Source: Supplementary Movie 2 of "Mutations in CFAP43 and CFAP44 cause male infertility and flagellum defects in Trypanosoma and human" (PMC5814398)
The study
The authors examine two flagellum-associated proteins, CFAP43 and CFAP44, in infertile men, in knockout mice and in the flagellated parasite Trypanosoma brucei, where each protein can be knocked down by tetracycline-induced RNA interference.

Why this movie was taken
It belongs to a set of recordings of flagellar beating. Its identity is unsure. The supplement lists Movie 2 as sperm from Cfap44+/- mice, but the cells here are far too short for mouse sperm against the scale bar and look like bloodstream-form T. brucei, which the supplement lists as Movies 3 to 5: parental (wild-type) cells, CFAP43 RNAi-induced cells or CFAP44 RNAi-induced cells. Which of these three is shown cannot be told from the labels. Single panel, greyscale light microscopy, apparently with no fluorescent marker; bright and dark tones are optical contrast only. 100 frames; the frame interval and total duration are not given. Scale bar 10 µm.

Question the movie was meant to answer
How do the flagella beat, and how do the cells change shape and position over the recording?

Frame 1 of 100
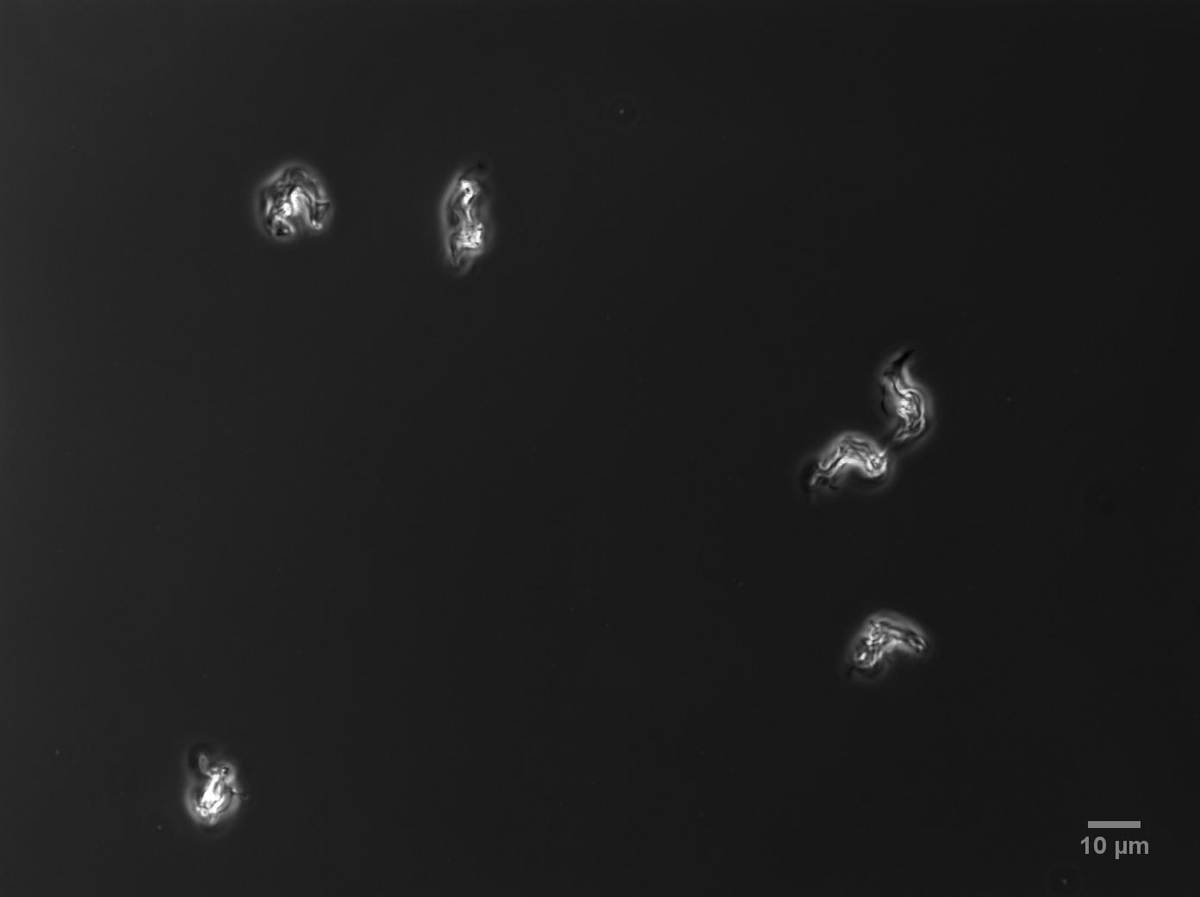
These cells are probably bloodstream-form *Trypanosoma brucei*: six bodies, most about 15 to 20 µm along their longest visible extent, far too short for mouse sperm. In this parasite a single flagellum leaves a pocket near the posterior end and runs forward attached along most of the body. Dyneins slide the axoneme's doublet microtubules, and because flagellum and body are coupled, each bend deforms the whole cell. In persistent swimmers, waves run from tip to base at about 18 Hz and pull the cell tip-first, while reversed waves turn it or back it up (PMC3499580). CFAP43 and CFAP44 are axonemal proteins: work in *Tetrahymena* and *Chlamydomonas* links them to a tether beside one inner-arm dynein, and in *T. brucei* they lie mainly between doublets 5 and 6 and the paraflagellar rod (PMC6398242). Losing them could therefore disturb bending.

Several bodies already look like more than one slender, one-flagellum cell. The lower joined cell has a long thin end plus a short hooked process partway along it, its partner has a fine filament bowed along its inner side, and the horseshoe and lone arched cells split at one end. The compact cell sends a fine process from one side and a blunt arm from an end. Dividing bloodstream cells carry an old and a new flagellum, the new one with a free tip (PMC4159584), and mutants that cannot divide accumulate flagella (PMC1579245); either would fit. Cells in the companion recording that is probably the parental line are slimmer, with about two-thirds of this outline area, so these are more likely depleted than parental. Two cells meet end to end, either a chance contact or daughters still joined late in division.

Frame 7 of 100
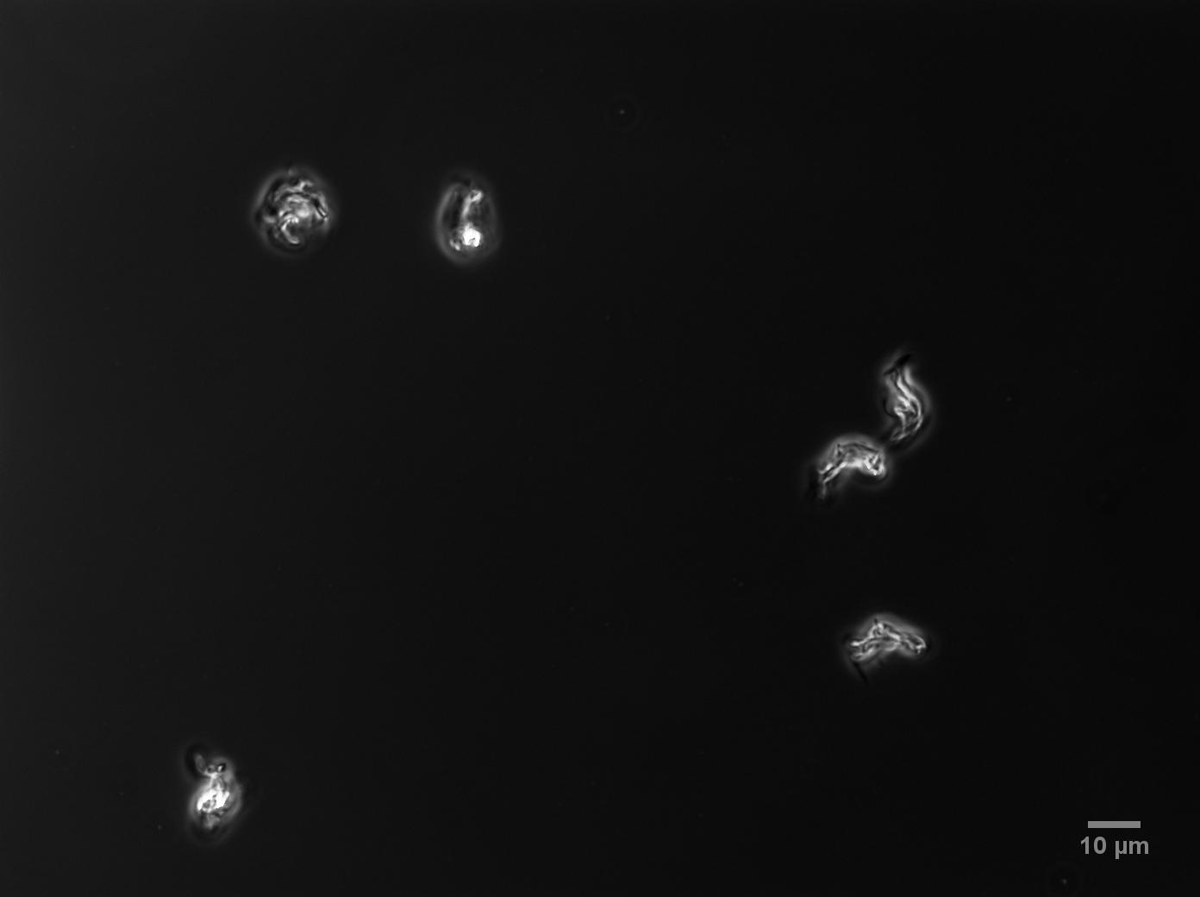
The flagella are beating, so at least some of their dyneins are working, but the strokes move none of the six cells more than a fraction of a body length. The changes are too large and too uneven along the body to be thermal jiggling. The elongated cell shortens, extends again and shortens once more, probably as bends carry its ends out of the focal plane, and the horseshoe cell closes into a near-ring. In the lone arched cell, the thin end swings into a new position almost every frame, and at 5 and 6 it splits into a short point and a longer process, so two flagellar tips probably share it. Bends there are probably too fast for this sampling to show which way the waves run.

The pair moves differently along its length: the thin free ends flick while the thicker bodies largely keep their curves. They stay joined at the same point, which slightly favours unfinished division over chance contact. The lack of travel could reflect sticking to the glass, ineffective or frequently reversing beats, or simply a short interval, so these frames do not by themselves reveal whether CFAP43 or CFAP44 is depleted.

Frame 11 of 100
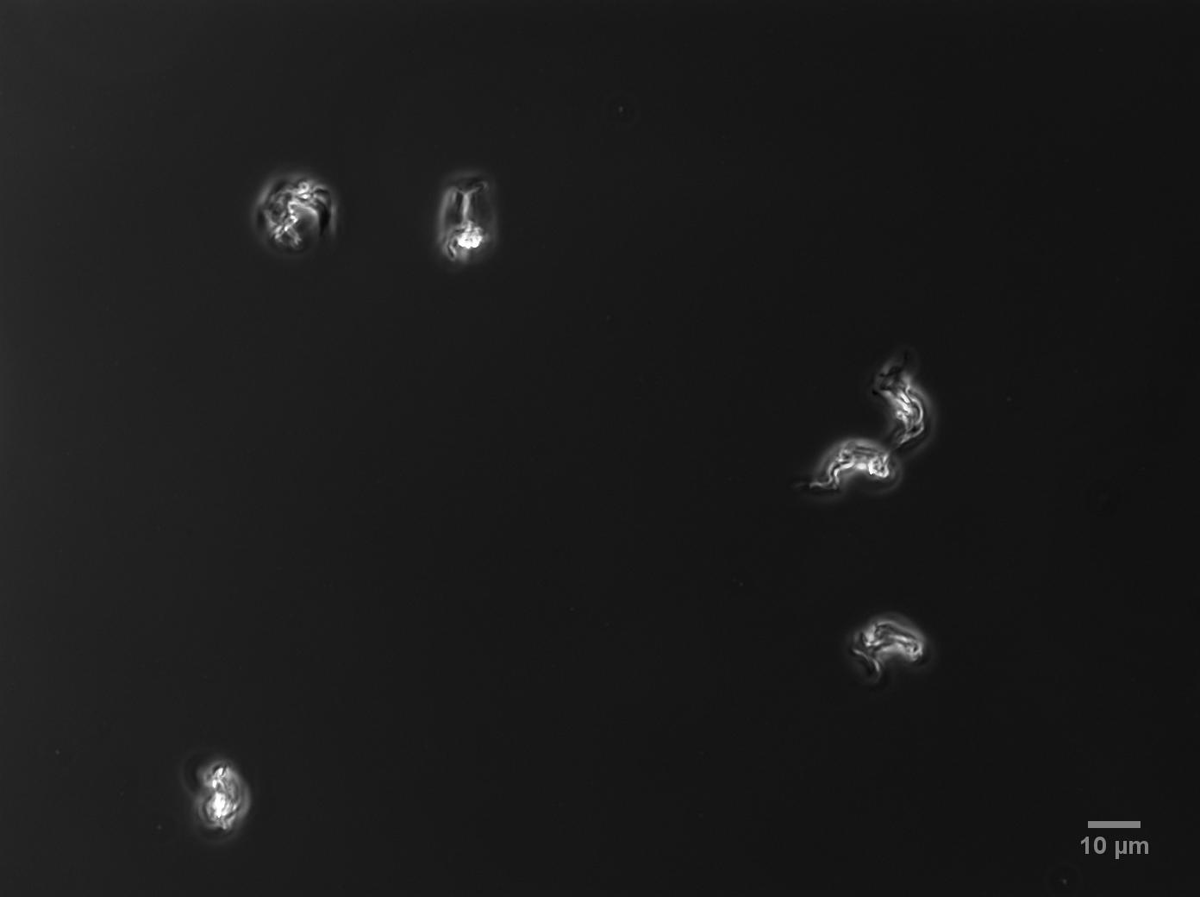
The flagella keep bending the cells without moving them away. In the lower member of the joined pair, the thin free end swings outward over successive frames, from trailing steeply below the body to pointing almost sideways, with a sharp bend where it meets the thicker body. The earlier suggestion that bends are too fast to sample may therefore not hold for this end, although faster beats could hide between frames.

The thicker ends remain joined while both thin ends move. If the thin ends are anterior, this is the posterior-to-posterior arrangement typical of bloodstream cells just before final separation (PMC4159584), when the cleavage furrow has run from front to back. Flagellar pulling helps such daughters separate in other work, but the link does not visibly give way here.

The lone arched cell curls more tightly. The ring-like cell keeps a round outline about 15 µm across while strands rearrange inside it: either one tightly coiled body, or a rounded cell with several flagella after failed division. These frames do not separate the two.

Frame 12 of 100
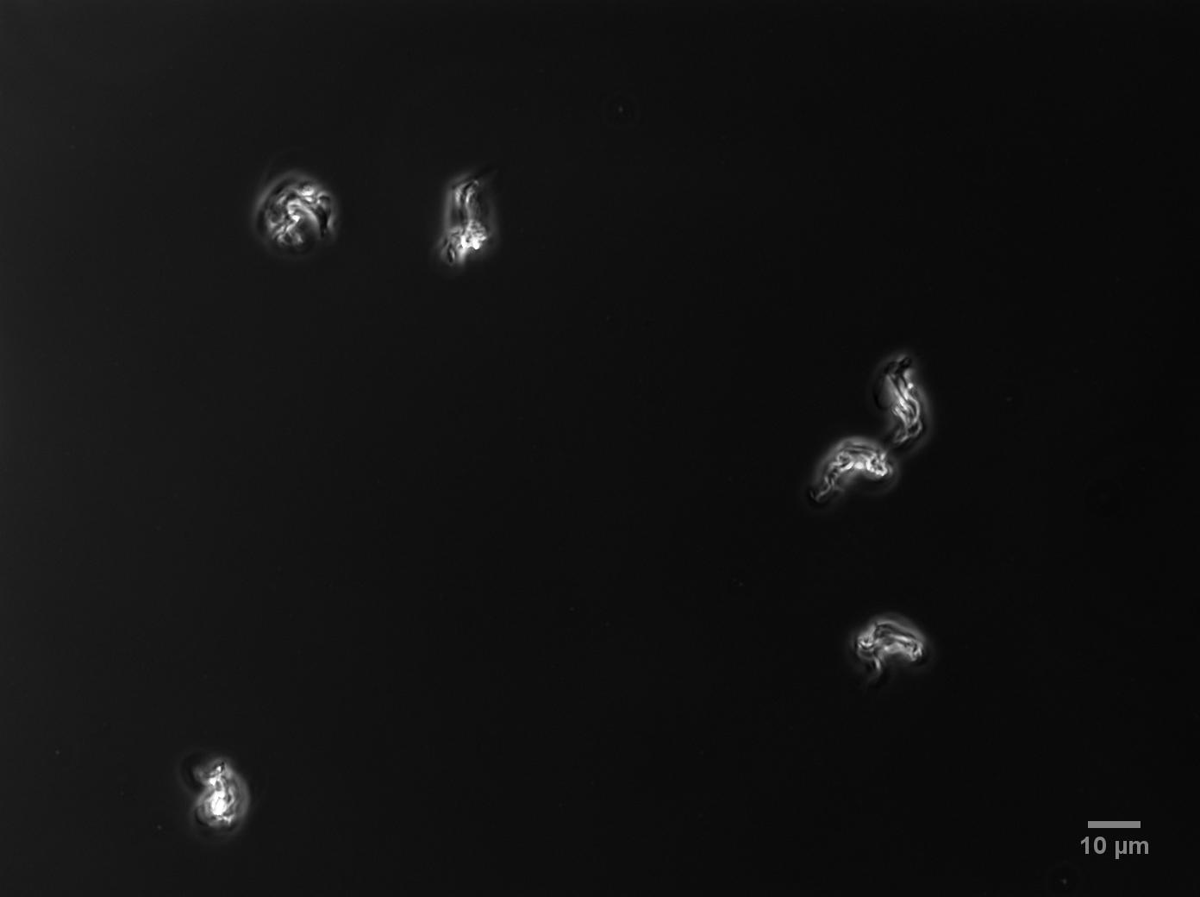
The flagellum of the lower joined cell probably reverses its bend here. The thin free end, which had swung out sideways over several frames, is back below the body within one frame, and the sharp bend where it meets the thicker part has opened into a smoother arc. Bending one way and then the other is what alternating dynein activity on opposite sides of the axoneme would produce. A slow swing out and a fast return could be a real asymmetry, but undersampling could mimic it, so I trust the earlier slow sweep less.

The upper partner also changes, its free end drawing into line with a straighter body, yet the junction stays put. A fine filament bows out beside that body, anchored near both its ends, so it is not the same structure as the free tip and may be a second flagellum. Each cell therefore bends without visibly pulling the pair apart. The elongated cell again shows a fine process beyond one end, as at 5 and 9, probably a flagellar tip passing through focus. The ring-like, lone arched and compact cells change only slightly, and none travels.

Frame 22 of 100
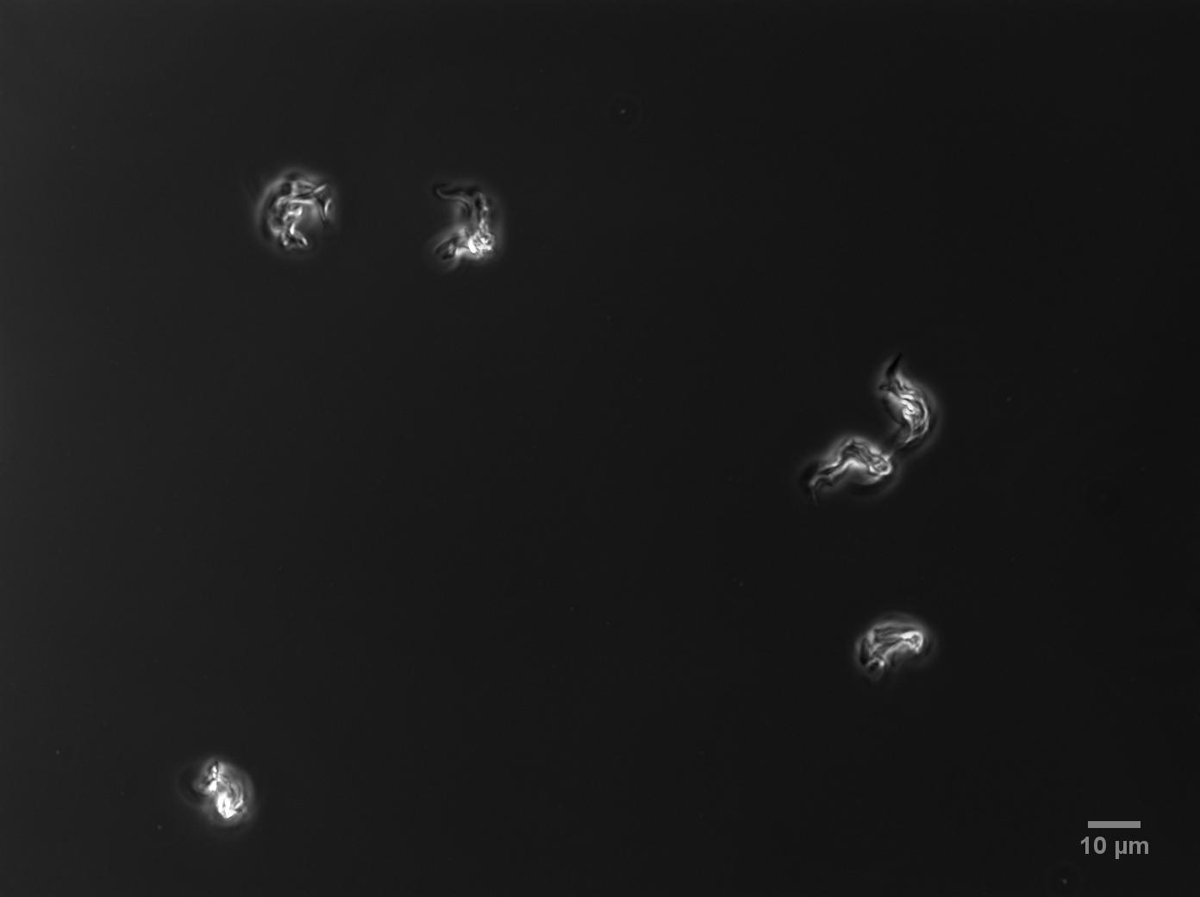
The flagella are now bending whole cell bodies as well as thin ends. The upper joined cell goes from a shallow S to a strong arch, while its free end points away from the arch's inner side, then folds toward it, then straightens upward. This corrects my earlier view that the thicker bodies largely keep their curves. The elongated cell shortens, lengthens, and then bows into a C with both ends on the same side, so its body is flexible rather than fixed in an abnormal posture. As it opens at 20 to 22, two parallel strands run along its middle, as expected of two flagella, or two undivided bodies, lying side by side.

The lower joined cell's free end drops, then swings outward within about two frames and stays largely out. That weakens the suggested slow-out, fast-return asymmetry and favours an irregular or undersampled beat. Despite both cells' bending, a narrow link still connects them, consistent with a late-division bridge.

The ring-like cell's strands spread apart, and at 13, 17 and 22 its free end splits into a short point and a longer process. That favours more than one flagellum over a simple coil. No cell swims away, so bending still does not become net travel.

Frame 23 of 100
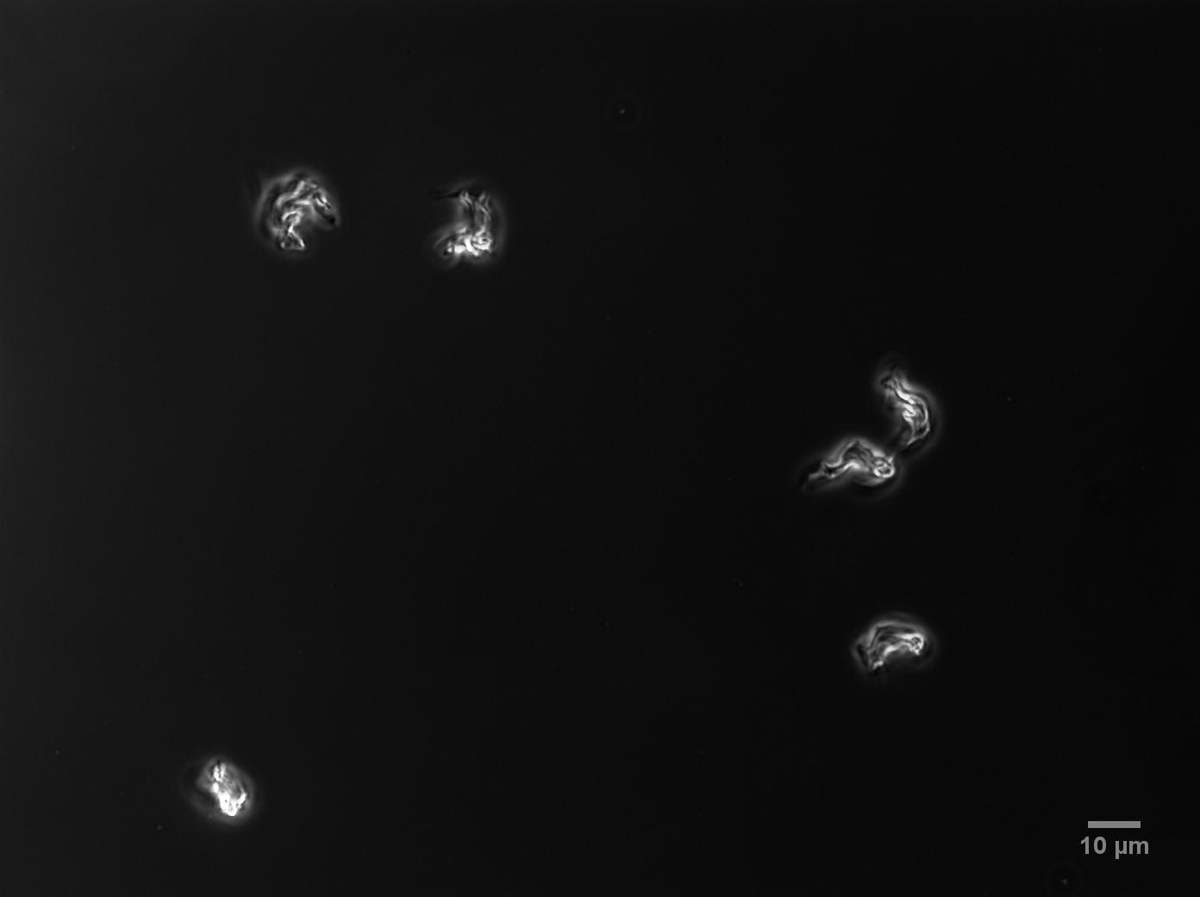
The flagella change the thin free ends more than the thick bodies over this single frame, which fits a slender, flexible tip bending more easily than the part tied to the microtubule-stiffened body. In the lower joined cell, the hooked tip straightens into line with the outstretched end while the arch behind it holds. The upper partner's pointed tip fades, probably by swinging out of focus, and its body keeps its curve. One step cannot show whether these bends start at the tip or arrive there from the base.

The ring-like cell now looks more like a horseshoe, with a thick curved band and a gap between its ends. The band is curled, but it holds several strands, so the horseshoe outline does not show that it is one body with one flagellum. The elongated cell keeps its C shape and its paired strands, so that bend outlasts the tip movements. The pair's link holds, and no cell travels.

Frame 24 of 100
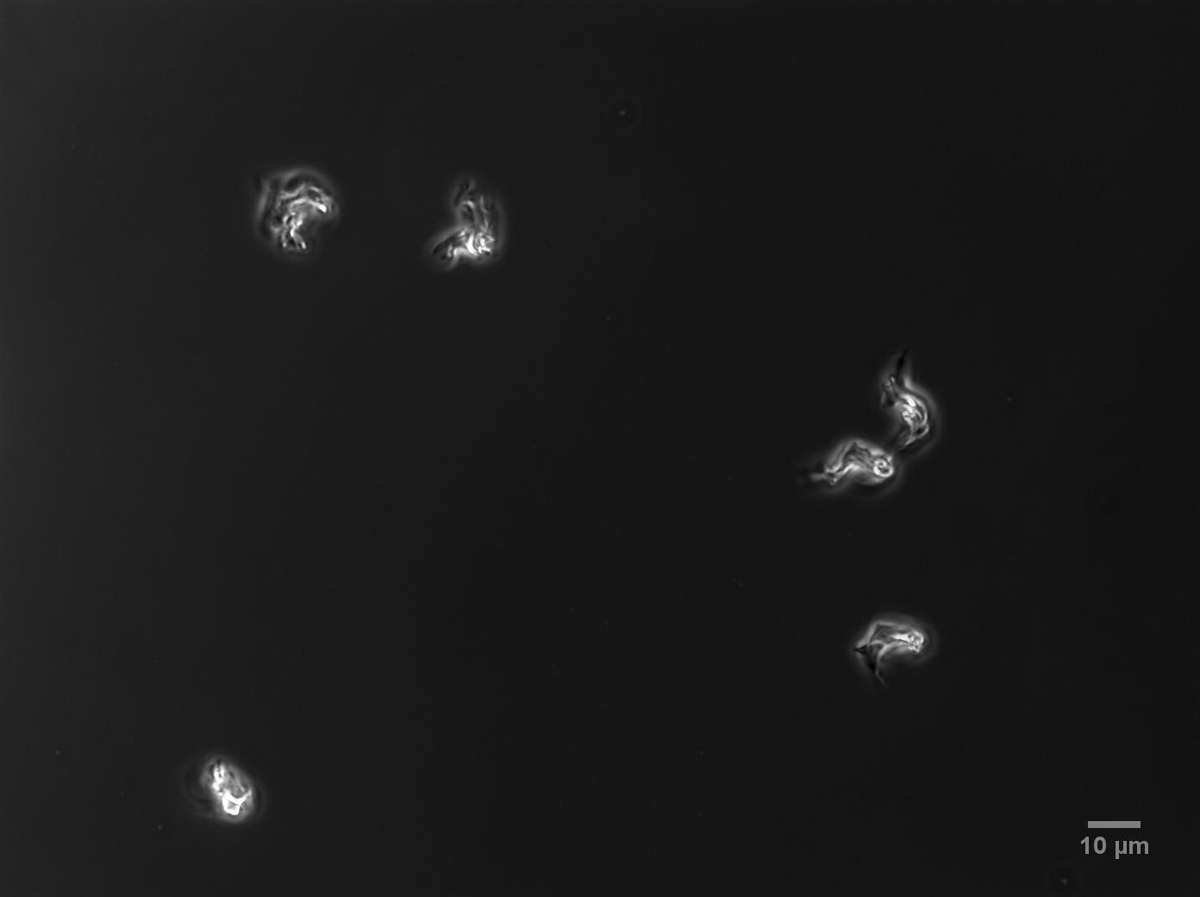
The flagella are probably bending these cells in three dimensions, so their thin ends pass in and out of the focal plane. The upper joined cell's pointed tip, which had faded, reappears as a slender extension curving away from the body and restores an S shape. This supports the earlier reading that it had left focus. A second, looped process hangs beside it, so two flagellar tips probably share this end. Its partner's outstretched tip meanwhile becomes fainter, while the thick arch behind it holds, so the two cells are not visibly moving in step.

The elongated cell swings one end from pointing sideways to pointing along its body, opening the C into an angled bend. Its C was therefore less persistent than I suggested, although the other limb stays bent. The lone arched cell's thin end is split again, into a short point and a fine longer process, as at 5 and 6. The pair's junction persists and no cell travels. One step still cannot reveal wave direction or whether either CFAP protein is depleted.

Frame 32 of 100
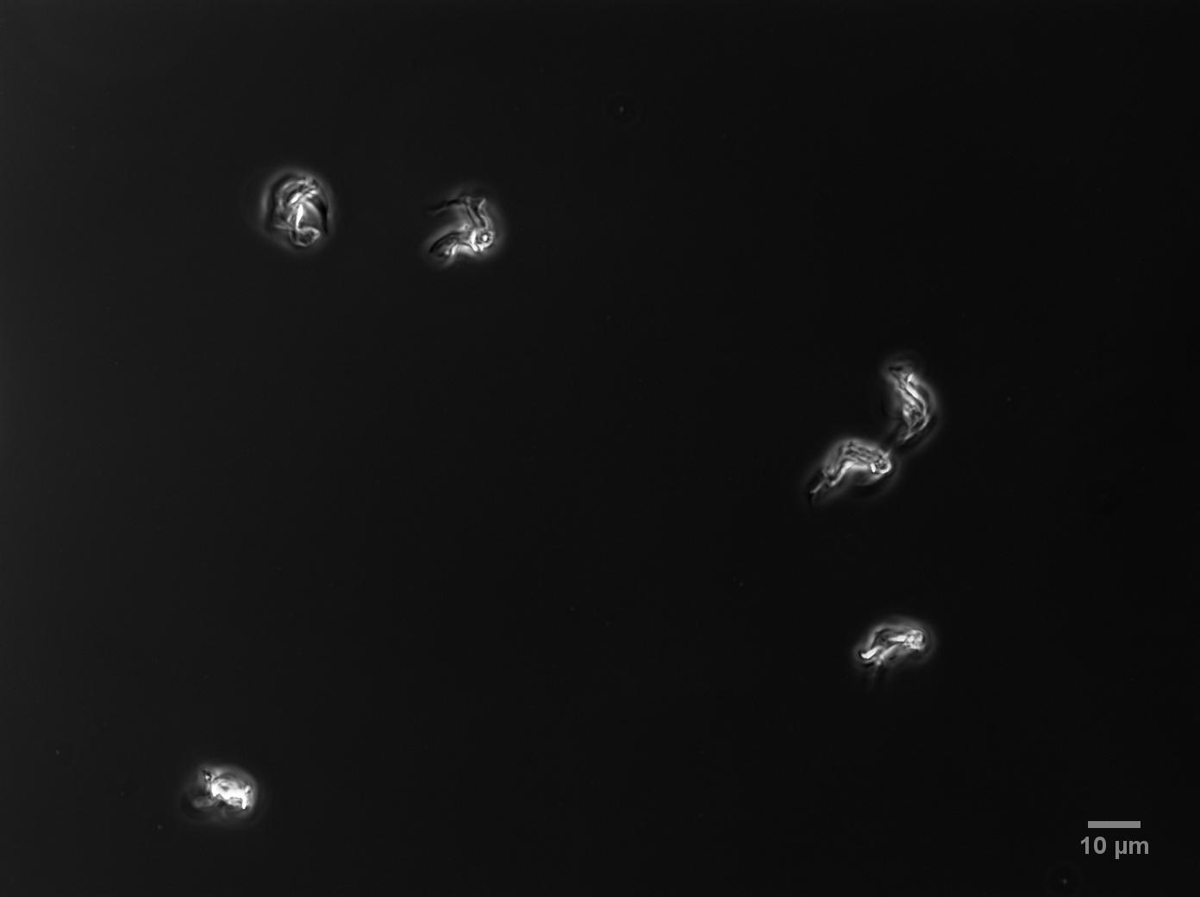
The flagella go on cycling bends through cells that stay in place, and some postures now recur. The lower joined cell's thin end drops from its outstretched position, swings sideways again, then drops once more, so my note that it stays largely out no longer holds. That return fits a repeating beat of roughly four to six frames, although undersampling could create the same apparent rhythm. At 28 to 30 a short second process projects from the bend behind the long tip and keeps its own angle.

The upper partner's tip curls steadily over to the opposite side before fading. At 29 and 30 a second fine strand loops to the other side of the same end, so each joined cell shows two thin ends. Bloodstream cells that start a new cycle before separating form such four-flagellum doublets (PMC4159584).

The horseshoe cell swings one end outward, then tucks it back into a near-ring with crossing strands. The elongated cell returns to a C, a posture it revisits. The compact cell's long axis turns markedly, and by 31 a fine thread curves out beneath it, separate from its blunt arm, so it probably has more than one flagellum. Repeated bending without travel could mean tethering or poor propulsion; these frames cannot separate them.

